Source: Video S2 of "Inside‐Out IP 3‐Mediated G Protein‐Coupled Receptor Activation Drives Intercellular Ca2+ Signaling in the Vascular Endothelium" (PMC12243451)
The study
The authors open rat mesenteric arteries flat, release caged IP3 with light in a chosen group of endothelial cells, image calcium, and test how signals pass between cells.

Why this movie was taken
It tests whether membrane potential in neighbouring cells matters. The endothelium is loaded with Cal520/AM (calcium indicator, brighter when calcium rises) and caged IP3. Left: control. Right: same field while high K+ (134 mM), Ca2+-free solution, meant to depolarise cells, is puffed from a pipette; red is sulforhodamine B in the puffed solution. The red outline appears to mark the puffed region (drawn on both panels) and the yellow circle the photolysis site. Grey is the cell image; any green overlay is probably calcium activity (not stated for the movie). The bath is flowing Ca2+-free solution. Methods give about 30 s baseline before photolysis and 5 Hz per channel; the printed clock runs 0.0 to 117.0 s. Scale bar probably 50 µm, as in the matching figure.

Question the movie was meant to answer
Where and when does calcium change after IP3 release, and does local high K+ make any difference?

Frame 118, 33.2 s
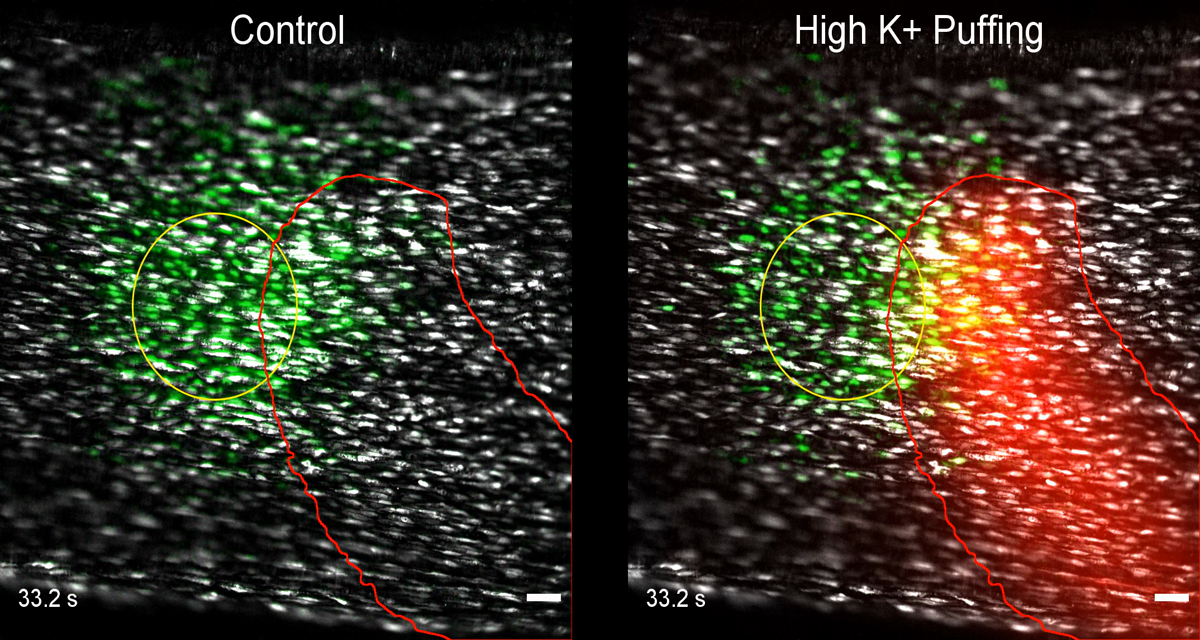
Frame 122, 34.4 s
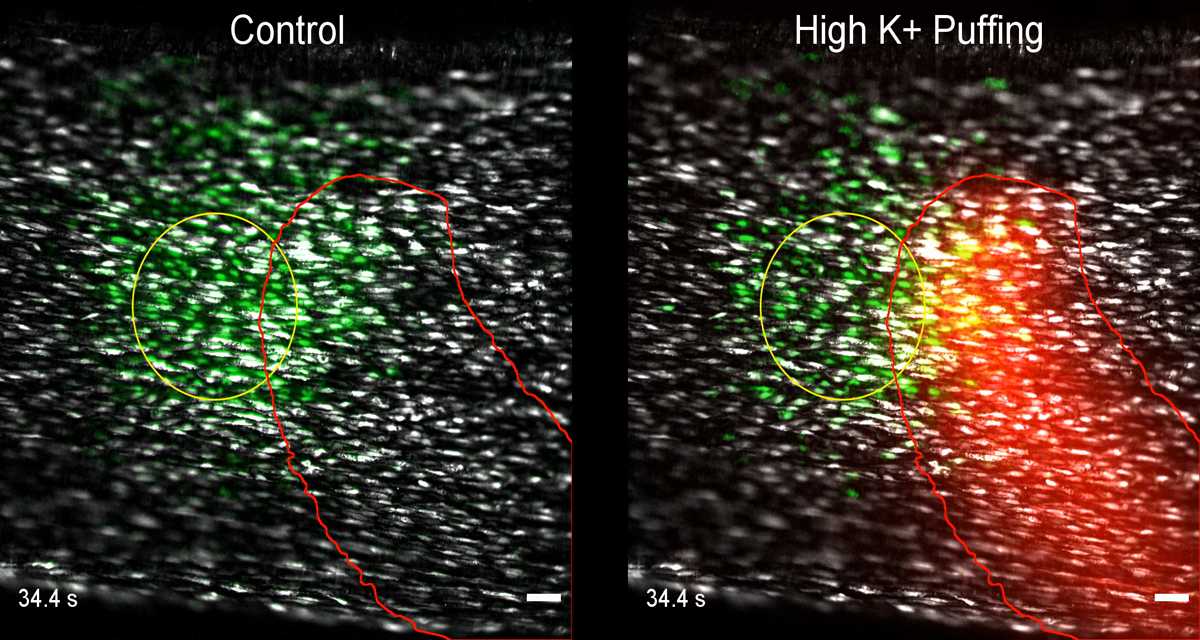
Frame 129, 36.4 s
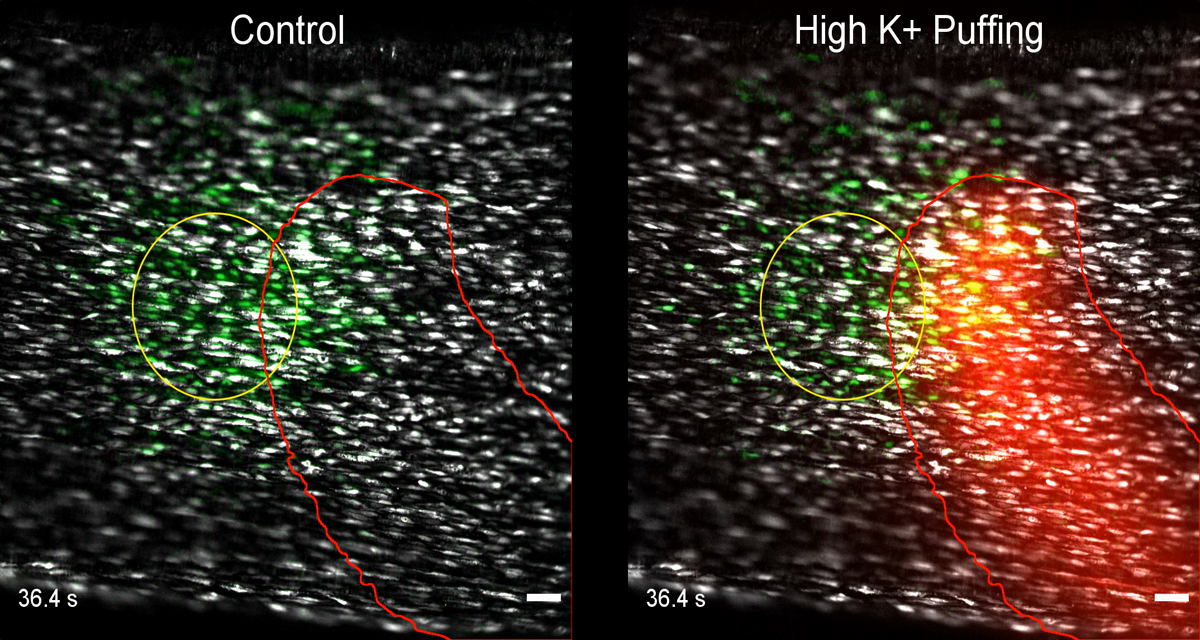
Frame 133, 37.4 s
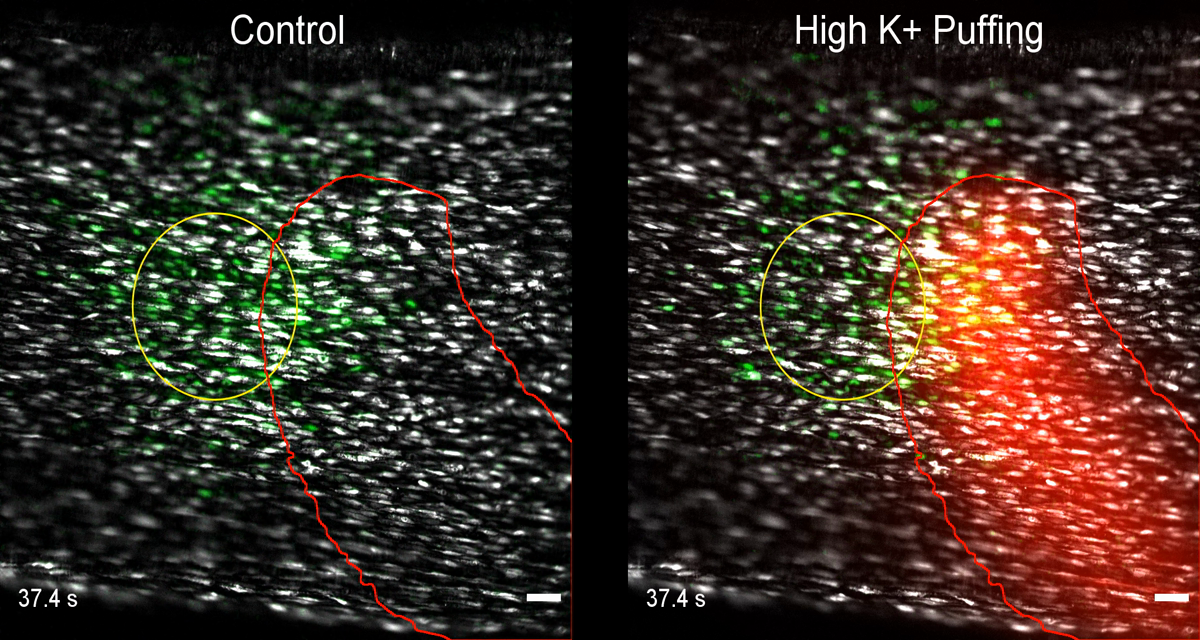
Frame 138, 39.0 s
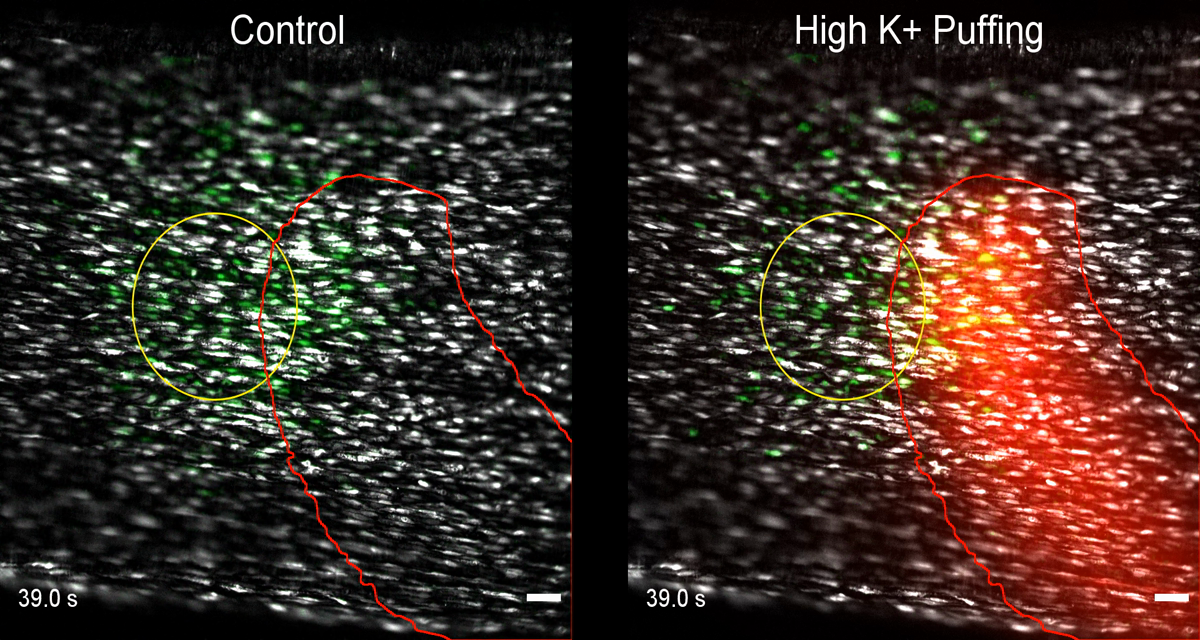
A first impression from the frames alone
Neighbours become independent repeat releasers with lengthening intervals. Seen: after the shared first response, scattered cells light for 1-2 s, fade and light again. My earlier counts gave 86 of 91 control cells and 75 of 83 high K+ cells (outside circle and outline, after about 37 s) as earlier responders. One control cell just outside the circle fires at about 40, 49, 58, 66 and 76 s. Known: moderately raised IP3 can drive cyclic store release. Inference: neighbours hold raised IP3 for tens of seconds, so what reached them was more than one brief Ca2+ pulse. Either IP3 diffused in or they made their own.

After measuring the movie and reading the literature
Neighbouring artery cells repeat calcium pulses, slowing down
After IP3 is released in one patch of one artery's lining, about half of the cells measured around the patch give at least two further calcium pulses, and each wait is usually about a fifth longer than the last; why they slow is not tested.

When IP3 is released in a disc of arterial endothelium, control cells in the disc rise once and decay, while cells around it act as separate pulse generators. In Video S2, outside the circle and outline, 100 of 222 detected control cells gave at least two later pulses and 52 gave three or more; 69 of 147 high K+ cells gave at least two. Pulses last about 1.6 s. Each wait was longer than the last in 143 of 167 control pairs, 73 of 83 without the first interval, and 82 of 98 in high K+. The median step is about 1.2-fold, too small for skipped beats. After 37 s neighbours coincide no more than shuffled cells; before that control cells do. The reader's example cell repeats but hardly slows. All this is one field, recorded twice.

The cause is untested: IP3 was not measured, and no blocker was added after the first response. Repeated release for tens of seconds fits a lasting IP3 rise, but three results limit that reading. First, lengthening is weak elsewhere: 302 longer against 158 shorter in S3 control, and 17/27 and 21/38 in S1. Rim cells in S3 still fire about three times a minute at 50-85 s, where S2 rim cells have stopped. S2 is in Ca2+-free solution and S3, by the Methods, in normal saline, so store loss may contribute; vessel and dose also differ. Second, with Gq/11 blocked from the start, 44 of 44 selected responders just outside the circle still repeat, and 53 of 64 inside it. Continuing Gq-driven production is thus not required there. Far cells rarely respond early (7 of 110), though 45 of 110 show some later low-threshold peak. Fig. 4B, with another Gq blocker, shows no in-circle repeats. Third, 46 of 82 control cells roughly 50-100 um beyond the edge respond within the first 0.4 s step, faster than the reported wave. Either UV uncaged IP3 there or frames were removed.

Beyond BAPTA, 22 of 430 cells reached two peaks and none three, so repeats without source calcium are not established.

Matched cells showed similar numbers of repeats in both runs (rho 0.63, n=115), but first intervals barely beat the neighbour null (0.39 against 0.33), and shared loading or light could produce both.

The paper plots such repeats in Figs 1C, 2A, 3A and 4A without discussing them in the text I read. Repeated IP3-driven release is known (established knowledge). The finding is real, unmeasured in the source, and largely ordinary.

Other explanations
(1) Direct uncaging outside the drawn circle by scattered or spread UV, omitted by the first reader. All cells carry caged IP3. In S2 control 50/54 cells at 1.1-1.4 radii and 46/82 at 1.4-1.8 radii reach half-maximum in the first response frame while the clock goes 28.6 to 29.0 s; at about 70 um/s a wave would travel only about 30 um, and 1.4-1.8 radii is roughly 50-100 um beyond the edge. Against: frames at photolysis may have been removed (S1 has blank frames there), and in S3 the first response is confined to the circle and its rim. Not separable here; 30-35% for inner cells. (2) Continued Gq/PLC production of IP3 in the neighbours: far cells rarely respond early with YM254890 (7/110 at 1.5-2.2 radii against 119/179), but that drug acts from the start and blocks the first response as well, so upkeep is untested; 30% as an additional source. (3) IP3 through gap junctions: Gap27 and high K+ results in the paper argue against it for the first wave, untested for repeats; 10%. (4) Repeated waves passing between cells: no late coincidence excess, though control cells do coincide before 37 s, which a shared start time could also give; 5-10%. (5) Spontaneous activity, movement, threshold crossing: under 3%. (6) Lengthening from skipped beats: ratio 1.2, under 5%. (7) Recovery from a large first release only: lengthening persists without the first interval; 10%.

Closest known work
Nearest: PMC12243451 (opened; the source) plots the repeats in Fig 3A; left as new are the counts, the 1.2-fold lengthening in S2, its weakness in S1/S3, and late neighbour independence. PMC6409003 (opened, passages): after wounding, many cultured corneal endothelial cells oscillate behind the wave, counted by number of peaks and linked to persisting ATP; same kind of behaviour, different tissue and trigger, no interval analysis found in the passages. PMC9328419 (opened, passages; same group): local cIP3 photolysis in mesenteric endothelium gives waves to distant cells with reproducible population responses; no passage found on repeats. PMC2917103 (search opening only): oscillations as random spike sequences in single cells. PMC12341962 (search opening only): HEK oscillations without SOCE whose shape changes with time. The search was limited to open papers and not exhaustive.

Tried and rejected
Low-threshold peak counts in the puffed panel (noise). An effect of high K+ on repeats in the puffed region: fewer detected, but red noise and display limits make it uninterpretable. Interval set by distance: weak, rho 0.16-0.35, although first intervals rise from 4.3 to 6.0 s outward in control. Late synchrony among neighbours: none. The BAPTA panel as a test of repeats without calcium in the source: 22 of 430 cells with two or more peaks in about 24 s, none with three, so it does not support the claim. Same-window S2/S3 comparison: script error, not redone. Far cells silent under YM254890: narrowed, because at a low threshold 45/110 and 33/106 far cells still show at least one later peak.

